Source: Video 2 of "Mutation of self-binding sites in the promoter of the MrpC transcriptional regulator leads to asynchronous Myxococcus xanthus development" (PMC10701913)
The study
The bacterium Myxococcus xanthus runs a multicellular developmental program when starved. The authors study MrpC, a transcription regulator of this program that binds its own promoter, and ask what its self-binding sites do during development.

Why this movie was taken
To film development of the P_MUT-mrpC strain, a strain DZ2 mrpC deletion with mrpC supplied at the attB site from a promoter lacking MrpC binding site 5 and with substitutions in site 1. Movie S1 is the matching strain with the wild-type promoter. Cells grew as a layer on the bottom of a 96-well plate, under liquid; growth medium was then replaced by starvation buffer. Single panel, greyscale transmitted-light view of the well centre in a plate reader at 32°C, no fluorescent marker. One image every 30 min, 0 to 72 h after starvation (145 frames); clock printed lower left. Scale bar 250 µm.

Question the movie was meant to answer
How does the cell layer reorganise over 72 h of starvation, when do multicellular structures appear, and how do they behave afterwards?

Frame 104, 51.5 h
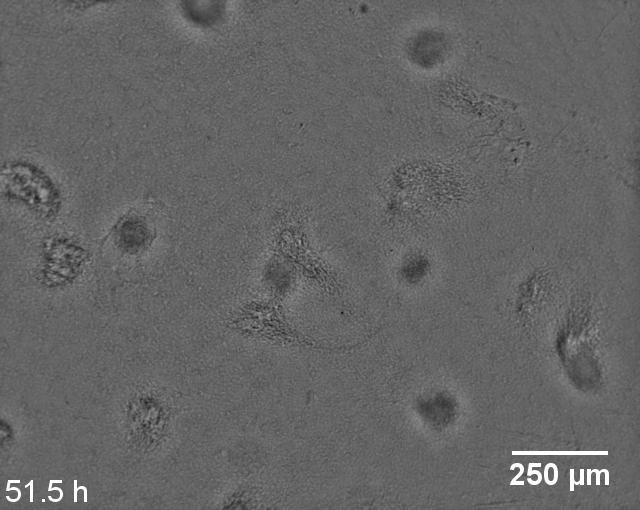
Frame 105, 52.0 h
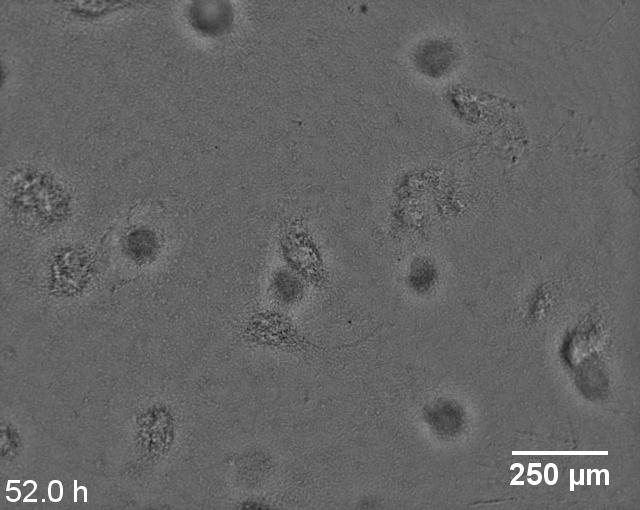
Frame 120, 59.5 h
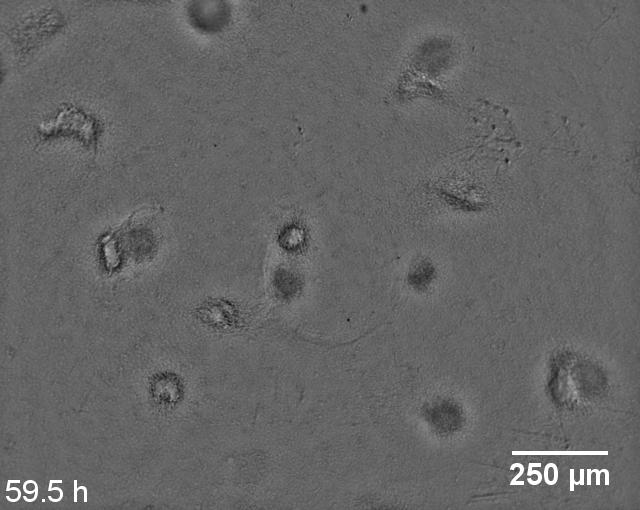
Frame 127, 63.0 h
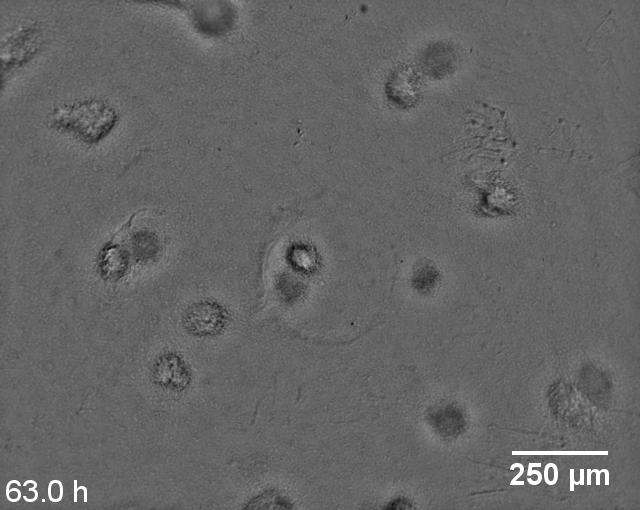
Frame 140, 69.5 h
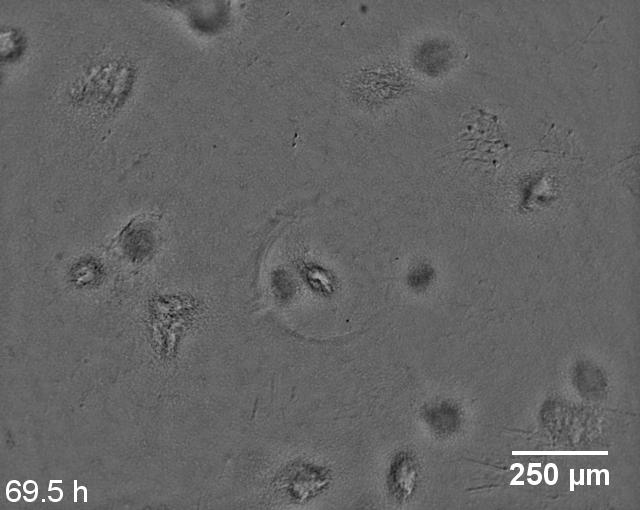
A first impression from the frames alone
Travelling groups pulse between loose, stretched sheets and dark-rimmed domes about every 1.5-2 h. Groups repeatedly alternate between a grainy, stretched form and a compact form with a dark rim and bright centre. The central group is a small dome at 59.5, 61.5 and 63 h and stretched between. Nearby cores keep their look in the same images, so focus alone cannot explain it. The cycle is far longer than single-cell reversal (about 8 min, cited in the notes), so a collective oscillation of packing and spreading is likely. At 30 min sampling, a faster true rhythm could be aliased.

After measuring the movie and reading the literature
Separate bacterial swarms pulse together in one movie
In one movie of starving Myxococcus bacteria, swarms in all six places measured, up to about 1 mm apart, bunched into domes and loosened again together about every 1.7 hours as sampled, while three stationary mound cores stayed nearly unchanged; what sets the rhythm is untested.

What could not be shown comes first. The rhythm described here did not repeat in Movie S3, the only other movie with swarms. No replicate of this strain, faster imaging or environmental log exists here, so cause and true period are untested.

Late in starvation, cells of this strain leave their mounds and travel as cohesive swarms, as the paper reports. The first reader saw such groups alternate between stretched sheets and dark-rimmed domes. That is correct for frames 114-145, and the swarms do it together, which was not noted.

I aligned frames on stationary cores and measured dome contrast in six windows. All six peak at 1.66-1.71 h. Of 54 window-pulses, 44 fall in the exact frame of the nine pooled peaks; agreement is complete at three peaks and only three of six at 134 and 141. All 15 pairs correlate, mean r 0.70, above all 2,000 circular shifts, over distances up to ~1.15 mm.

Optics do not explain it. Three cores vary by 1.5-2.6% against 9-32% in swarm windows, and regressing cores, plate marks and background out leaves r at 0.73. Outlines also switch between round and elongated. Shrinking itself is weak: the long axis shortens in five of six windows but significantly in one, and a second mask gave one significant result in the opposite direction. Before frame 114 cores fluctuate too, so I make no claim there.

Why in unison? Swarms may entrain each other through the liquid, or the plate reader may impose a rhythm to which motile cells respond. Synchrony between the two halves of the field rises with time, from -0.16 to 0.54 to 0.91 after core fluctuations are removed. That suits entrainment, but also growing sensitivity to an outside driver. A lag in one window changed from 4 to 14 min between halves, so it decides nothing. Sampling every 30 min also allows true periods of 42.6, 23.1 or 17.6 min.

The paper's text and Figures 1, 3 and 4 do not show the pulsing; supplementary images could not be opened and were checked by caption. The paper only speculates that MrpC levels oscillate. Other searches found rippling and aggregate dispersal, not separate swarms rounding in unison; older literature is untested.

I conclude that synchronous pulsing is real in this one movie; coupling is about 40% likely, an external driver about 45%. Imaging several wells every 30-60 s with logged temperature would decide: a driver predicts one phase in all wells, coupling independent phases.

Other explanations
1. Shared external driver (plate-reader heating, gas, light or motion) acting on motile swarms: about 45%. For: near-zero lag among most windows, steady period. Against: absent from S3 swarms, though that may be another run. S1 has no swarms to sense it. One of three stage-shift correlations tried, with S1's shift, was r -0.41 and is unexplained. Cannot be separated from coupling with these movies.
2. Aliasing: true period may be 42.6, 23.1 or 17.6 min. Not excluded; compatible with either cause. Intermediate forms in successive frames fit the slow period without proving it.
3. Focus or display scaling: about 5% for frames 114-145 (cores steady, outlines change between round and elongated); open for 104-113.
4. Independent oscillators aligned by chance: under 2% (0 of 2,000 circular shifts).
5. Irregular reshaping with no rhythm: fits S3; rejected for S2 after frame 114 by the permutation tests (6 of 6 windows p<0.05).

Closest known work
Nearest paper opened: PMC10701913, same movie and swarms. Same: cohesive swarms that travel and reverse; a hypothetical MrpC oscillation motif (S6 Fig). New: measured rhythmic change between sheet and dome and its synchrony between separate swarms; no link to MrpC levels is shown.
PMC10654071 (opened, keyword passages): aggregate dispersal on agar; no hit for rhythmic or synchronised aggregates.
PMC13484084 (opened, only ~2,600 characters available): no matching word.
Not opened, abstracts only: PMC3459850, PMC8468851 (rippling: travelling density waves, not separate groups rounding together); PMC12694845 (B. subtilis metabolic oscillation model); PMC13299615 (Pseudomonas pili-driven collective oscillation). Older work on rhythmic movements in myxobacteria is recalled from memory and was not found or tested; it could lower the novelty.

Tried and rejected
Whole-image registration locked on fixed marks; cores were tracked instead. First core1 and bg windows were badly placed and replaced. Footprint area by texture mask: no reliable shrinkage, one window opposite. Top-right lag as evidence of a travelling signal: dropped, unstable between halves. Stage shift as driver: no correlation in S2. The ring near the central core is at the same place in S1, so a plate or optical mark. Search for the rhythm in S3: negative. Frames 104-113: not claimed, focus varies.

